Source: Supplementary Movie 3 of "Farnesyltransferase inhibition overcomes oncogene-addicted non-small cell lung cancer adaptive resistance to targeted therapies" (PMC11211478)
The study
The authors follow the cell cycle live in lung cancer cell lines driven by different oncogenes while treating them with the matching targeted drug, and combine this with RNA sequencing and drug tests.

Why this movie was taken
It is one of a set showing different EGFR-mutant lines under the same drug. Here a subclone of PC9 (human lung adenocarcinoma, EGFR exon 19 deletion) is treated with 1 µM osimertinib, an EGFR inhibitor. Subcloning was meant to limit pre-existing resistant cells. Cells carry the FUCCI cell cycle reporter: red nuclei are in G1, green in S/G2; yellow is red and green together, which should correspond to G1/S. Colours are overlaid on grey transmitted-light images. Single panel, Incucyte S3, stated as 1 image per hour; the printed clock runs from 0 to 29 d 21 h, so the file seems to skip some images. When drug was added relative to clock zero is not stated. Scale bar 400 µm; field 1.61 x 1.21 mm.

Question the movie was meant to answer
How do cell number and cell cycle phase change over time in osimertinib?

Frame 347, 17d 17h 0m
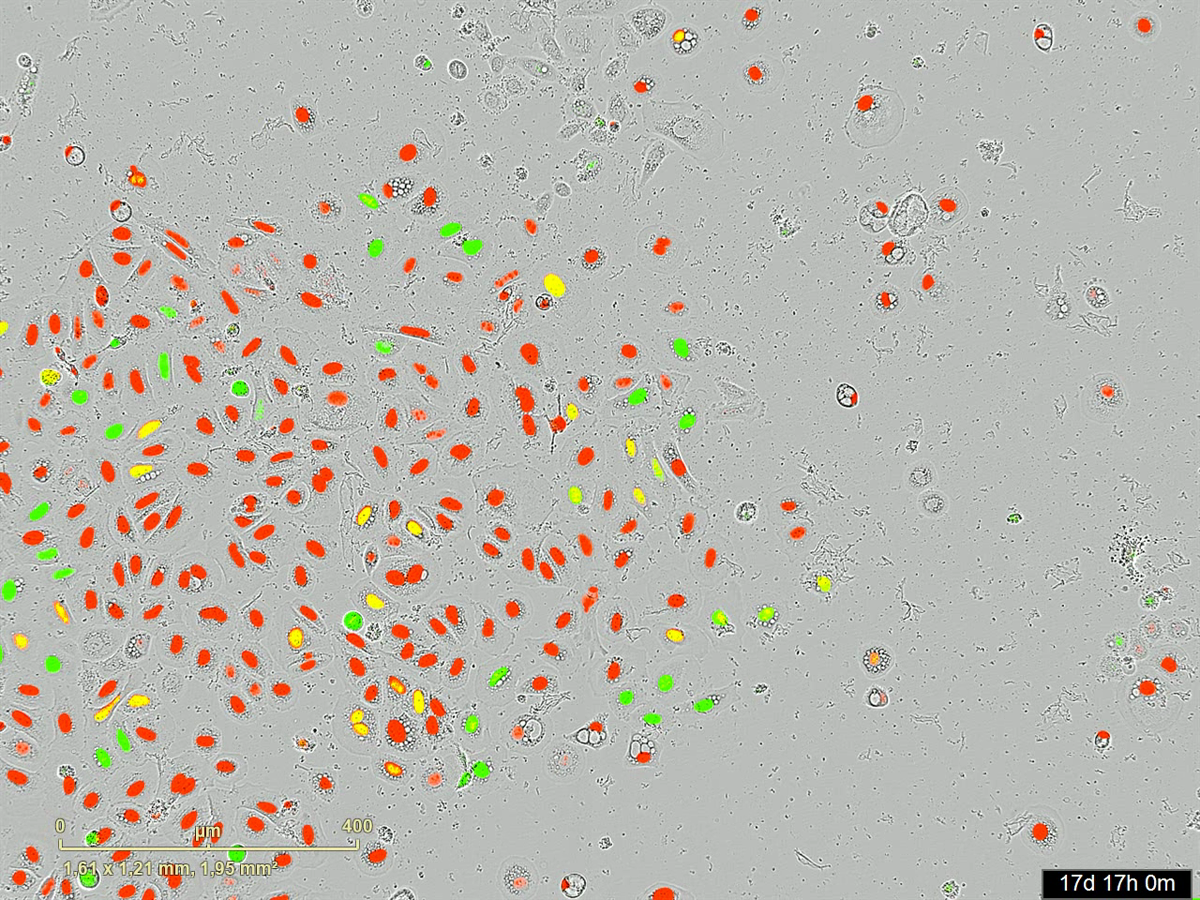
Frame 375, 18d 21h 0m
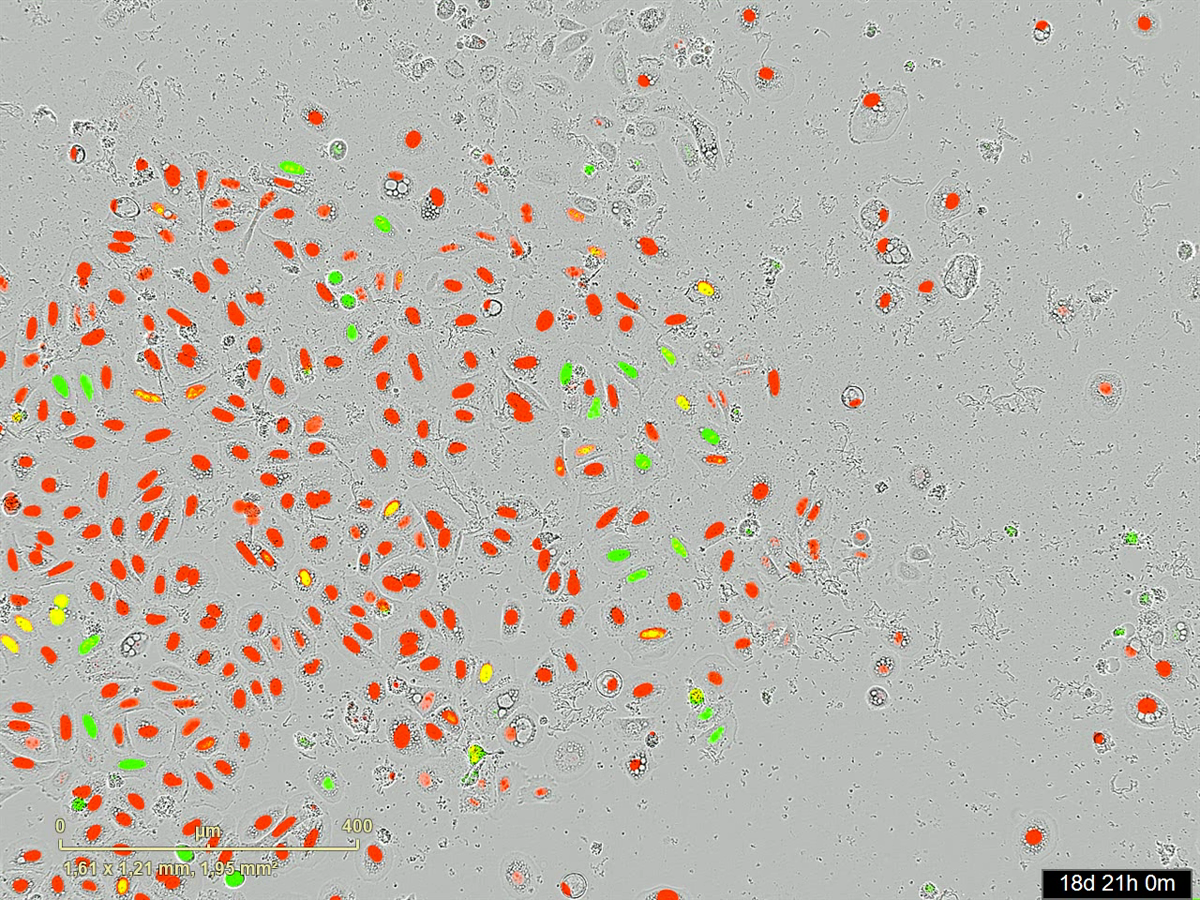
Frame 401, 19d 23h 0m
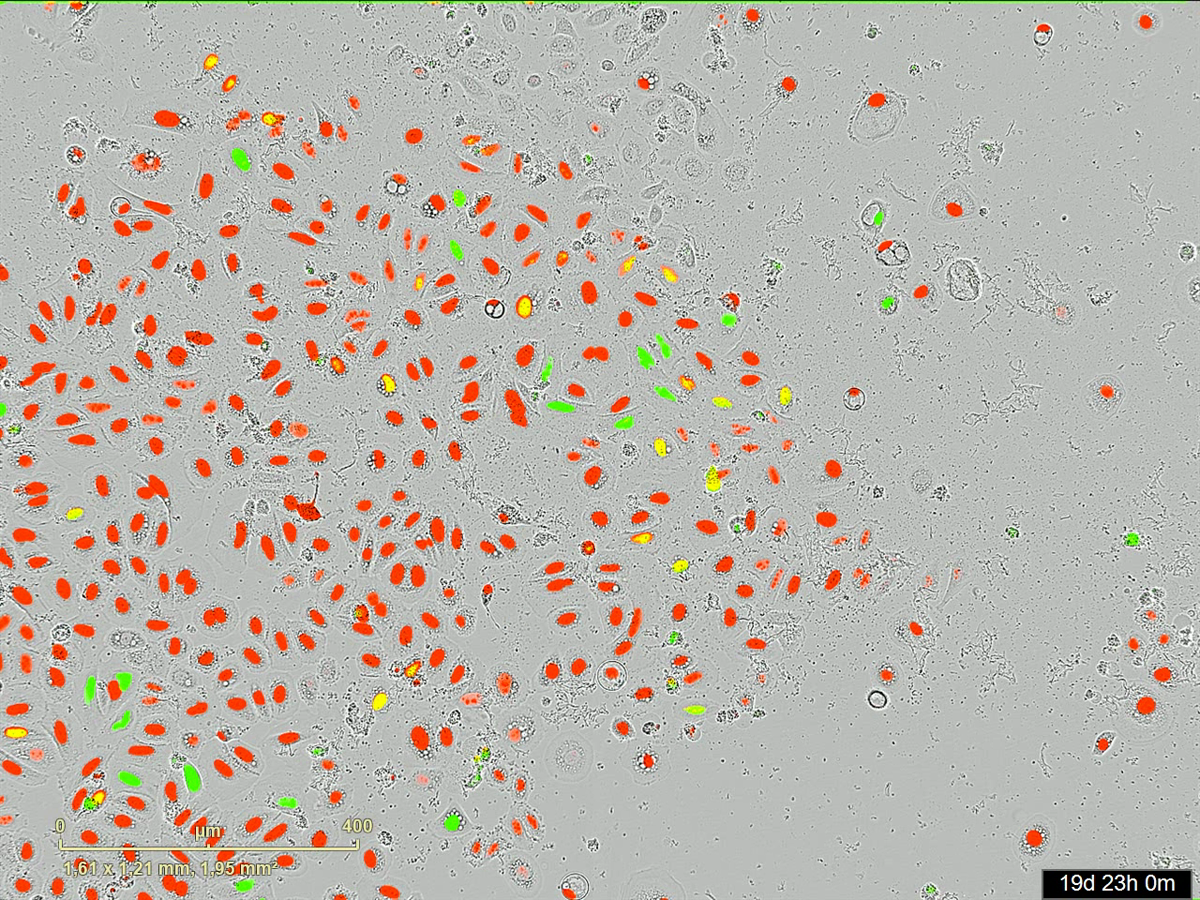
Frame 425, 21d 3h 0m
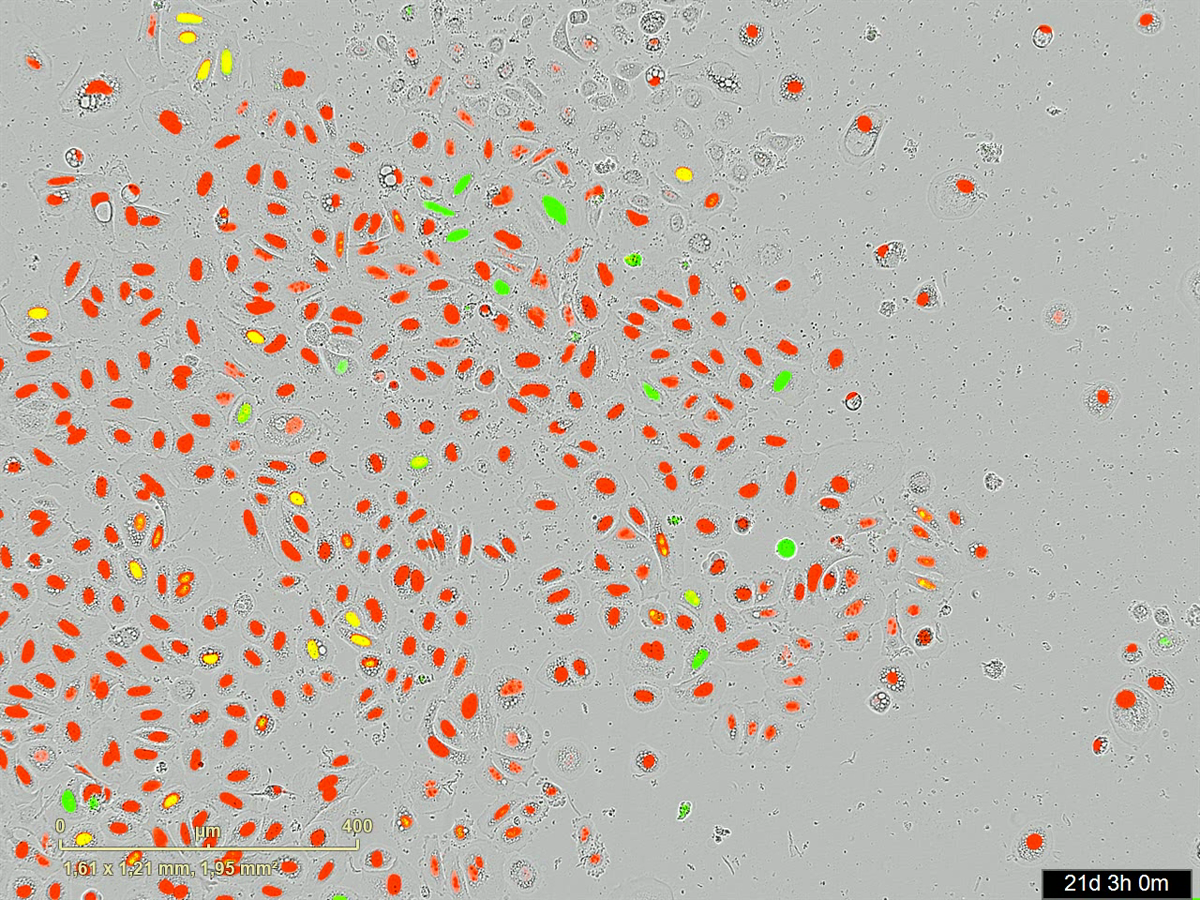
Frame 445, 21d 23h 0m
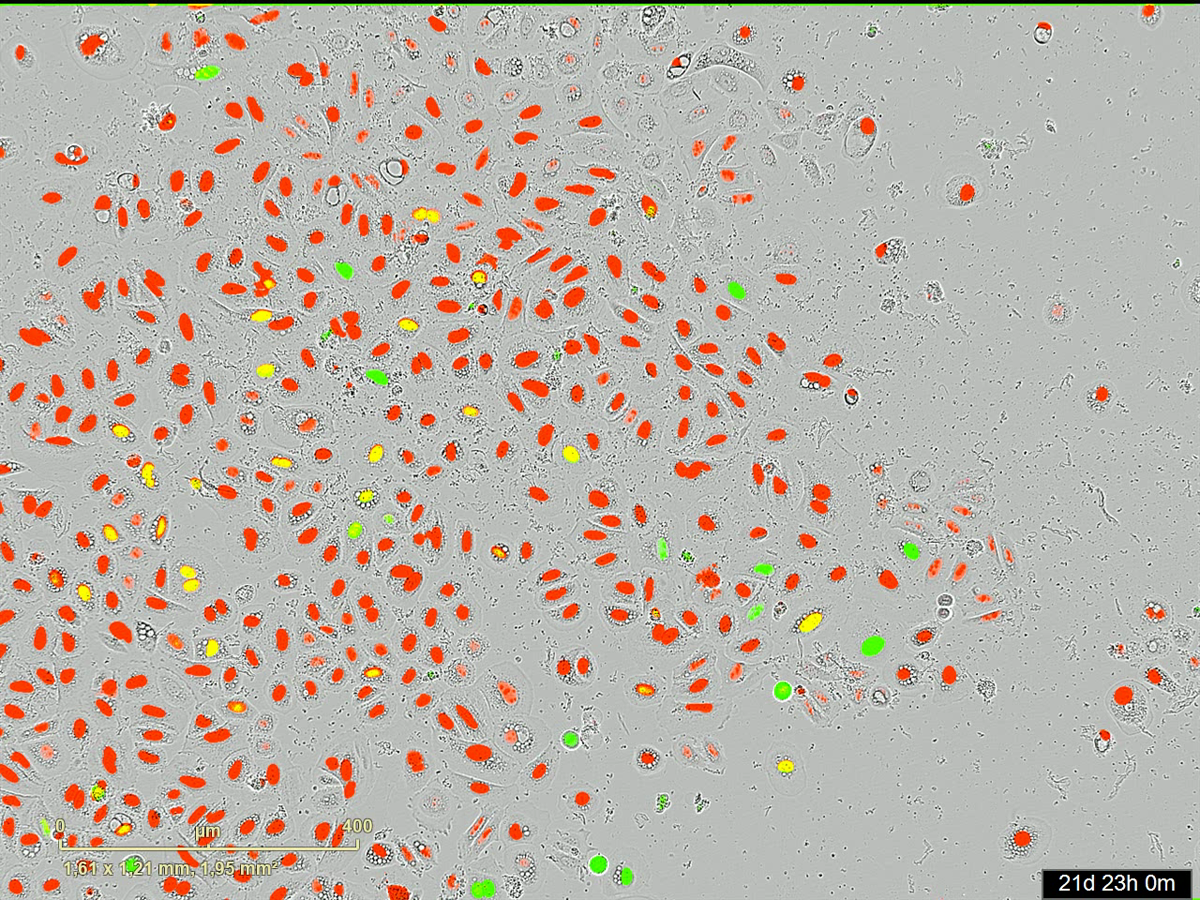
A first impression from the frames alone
S-phase entry in the arrested interior recurs in pulses about four days apart, in step with the probable medium changes. Seen: double-positive interior nuclei are frequent around 17d 3h-17d 19h, 21d 3h-21d 23h, 24d 12h-25d 8h and 29d 1h-29d 21h. They are much sparser around 18d 11h-19d 23h, 22d 19h-24d 0h and 26d 18h-27d 16h. Abrupt debris loss suggests medium changes near 16d 15h, 20d 21h, after 24d 16h and near 28d 17h, so each pulse peaks within about a day of one. Scattered cells also entered S phase about a day after the 4d clearing. The notes judged each episode alone and set aside the medium change because some entries began first; four repeats make phase-locking worth testing. Inference: fresh serum may push cells over the RB threshold, while falling effective drug or accumulated autocrine ligand late in each interval may start early entries. If so, part of the apparent drug-tolerant cycling follows the feeding schedule.

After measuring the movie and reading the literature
Drug-held cells enter division around medium changes
In one film of lung cancer cells under osimertinib, cells inside the recovering colony began copying their DNA two to three times as often in the day after each of four probable medium changes as between changes, and the paper plots similar pulses in other cell lines without, as far as I found, commenting on them.

What cannot be said comes first: no feeding record, drug measurement or altered schedule exists here, so cause is untested. This is one well and four late medium changes, themselves inferred from debris.

Most PC9 cells surviving osimertinib sit in G1. The first reader saw double-positive nuclei inside the colony come and go about every four days. Debris alone gives eight abrupt clearings, 2.8 to 4.2 days apart, so four days is the late feeding schedule, not a property of the cells.

The pulses are real. Red nuclei becoming double-positive were tracked and rates corrected for cells at risk. In the day after the four late changes, 115 interior cells entered, at 0.12-0.18 per red cell-day; late in the interval, 48 did, at about 0.06. After exceeds late in all three testable intervals, at three green cut-offs and three depths. All 14 entries checked by eye showed a nucleus gaining green. Clean medium brightens green nuclei at two changes, but dropping those frames leaves 0.115 against 0.046. Statistics are modest: p = 0.015 for entries but 0.054 for the interior fraction, and none for green cells.

Entry mostly leads on. Of 246 tracked interior entries, 84 became green and 73 went back to red; 56 of those 73 had shrunk nuclei, mostly visible as division into two daughters. My earlier suggestion of frequent aborted entry is withdrawn.

Fresh medium is the likeliest driver, but not alone. Scattered early cells rise about a day after two of four changes, as refeeding predicts. Against it, entry is already raised before three of four late changes at the lower cut-off, though clearly in only one at the strictest, and is highest within six hours. Falling drug or accumulated ligand may contribute; neither was measured. In H3255, none of three clearings is followed by a pulse, but that line does not recover.

The source paper plots similar 3-4 day S/G2 pulses in PC9 parental, HCC827, Calu-1 and H3122, without comment in the text I read or searched. For this subclone it plots a sawtooth instead. Cells for single-cell sequencing were sorted 24 h after a medium change; whether this affected them is untested.

Refeeding arrested cells is classical. What is new is narrow: per-cell evidence, in one colony, that cycling under a targeted drug is partly timed by feeding. A shifted schedule or continuous perfusion would decide the cause.

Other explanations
(1) Late-interval drive alone, such as falling drug or accumulated ligand, ended by fresh drug: about 20%. For: early rise before 3 of 4 changes. Against: it weakens to 1 of 4 at the strict cut-off, although a strict cut-off also detects entry later; and entry stays raised for a day after the change. Drug and ligand unmeasured.
(2) Loss of neighbours or debris at washing, freeing space: about 10%; not separable here.
(3) Clonal synchrony or a daily rhythm: about 10%. For: swings about a day apart in the small colony at 7-11 d; changes fall at similar clock hours; a mid-interval interior bump at 18.5-19.2 d (11 entries). Against: low rates for most of 2-3 d in later intervals.
(4) Optical or display artefact as main cause: about 5%. For: brightening at two changes. Against: excess without the first frames, at all cut-offs, and none in H3255.
(5) Free-running four-day oscillator: under 1%; intervals vary.

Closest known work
Nearest opened: PMC11211478 (source), which plots pulses in other lines and under other drugs without attributing them. What is left as new: dating the medium changes from the film, per-cell entry rates around them, and showing it inside the colony of a line whose own plot hides it. PMC7979728 (opened by keyword passages): melanoma cells escape BRAF inhibitor and re-enter cycle, drug refreshed at 48 h or every 3.5 d; no link between refreshment and re-entry in the passages read. Abstracts only: PMC3735496 (serum overcomes contact inhibition in confluent muscle cells, no drug); PMC2363846 (pancreatic cancer cells grow better when medium is not replaced, autocrine ligand; opposite sign); PMC8912726 (fluid flow makes quiescence shallower). Refeeding dense cultures into S phase is established knowledge.

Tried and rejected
Withdrawn: my earlier reading that interior entries often abort; size change and montage show mostly division. Rejected: fixed four-day period. Negative or weak: green fraction (no positive coupling), interior fraction alone (p = 0.054), margin, 6.92 d change, early rise at the strict cut-off in 3 of 4. Image gaps at 12.2-13.7, 15.1-15.7, 20.5-20.7 and 26.8-27.7 d fall in or near windows used. The end of the last pulse is not seen. Source Data were not available. The first reader's four proposed late change times all match the debris falls.

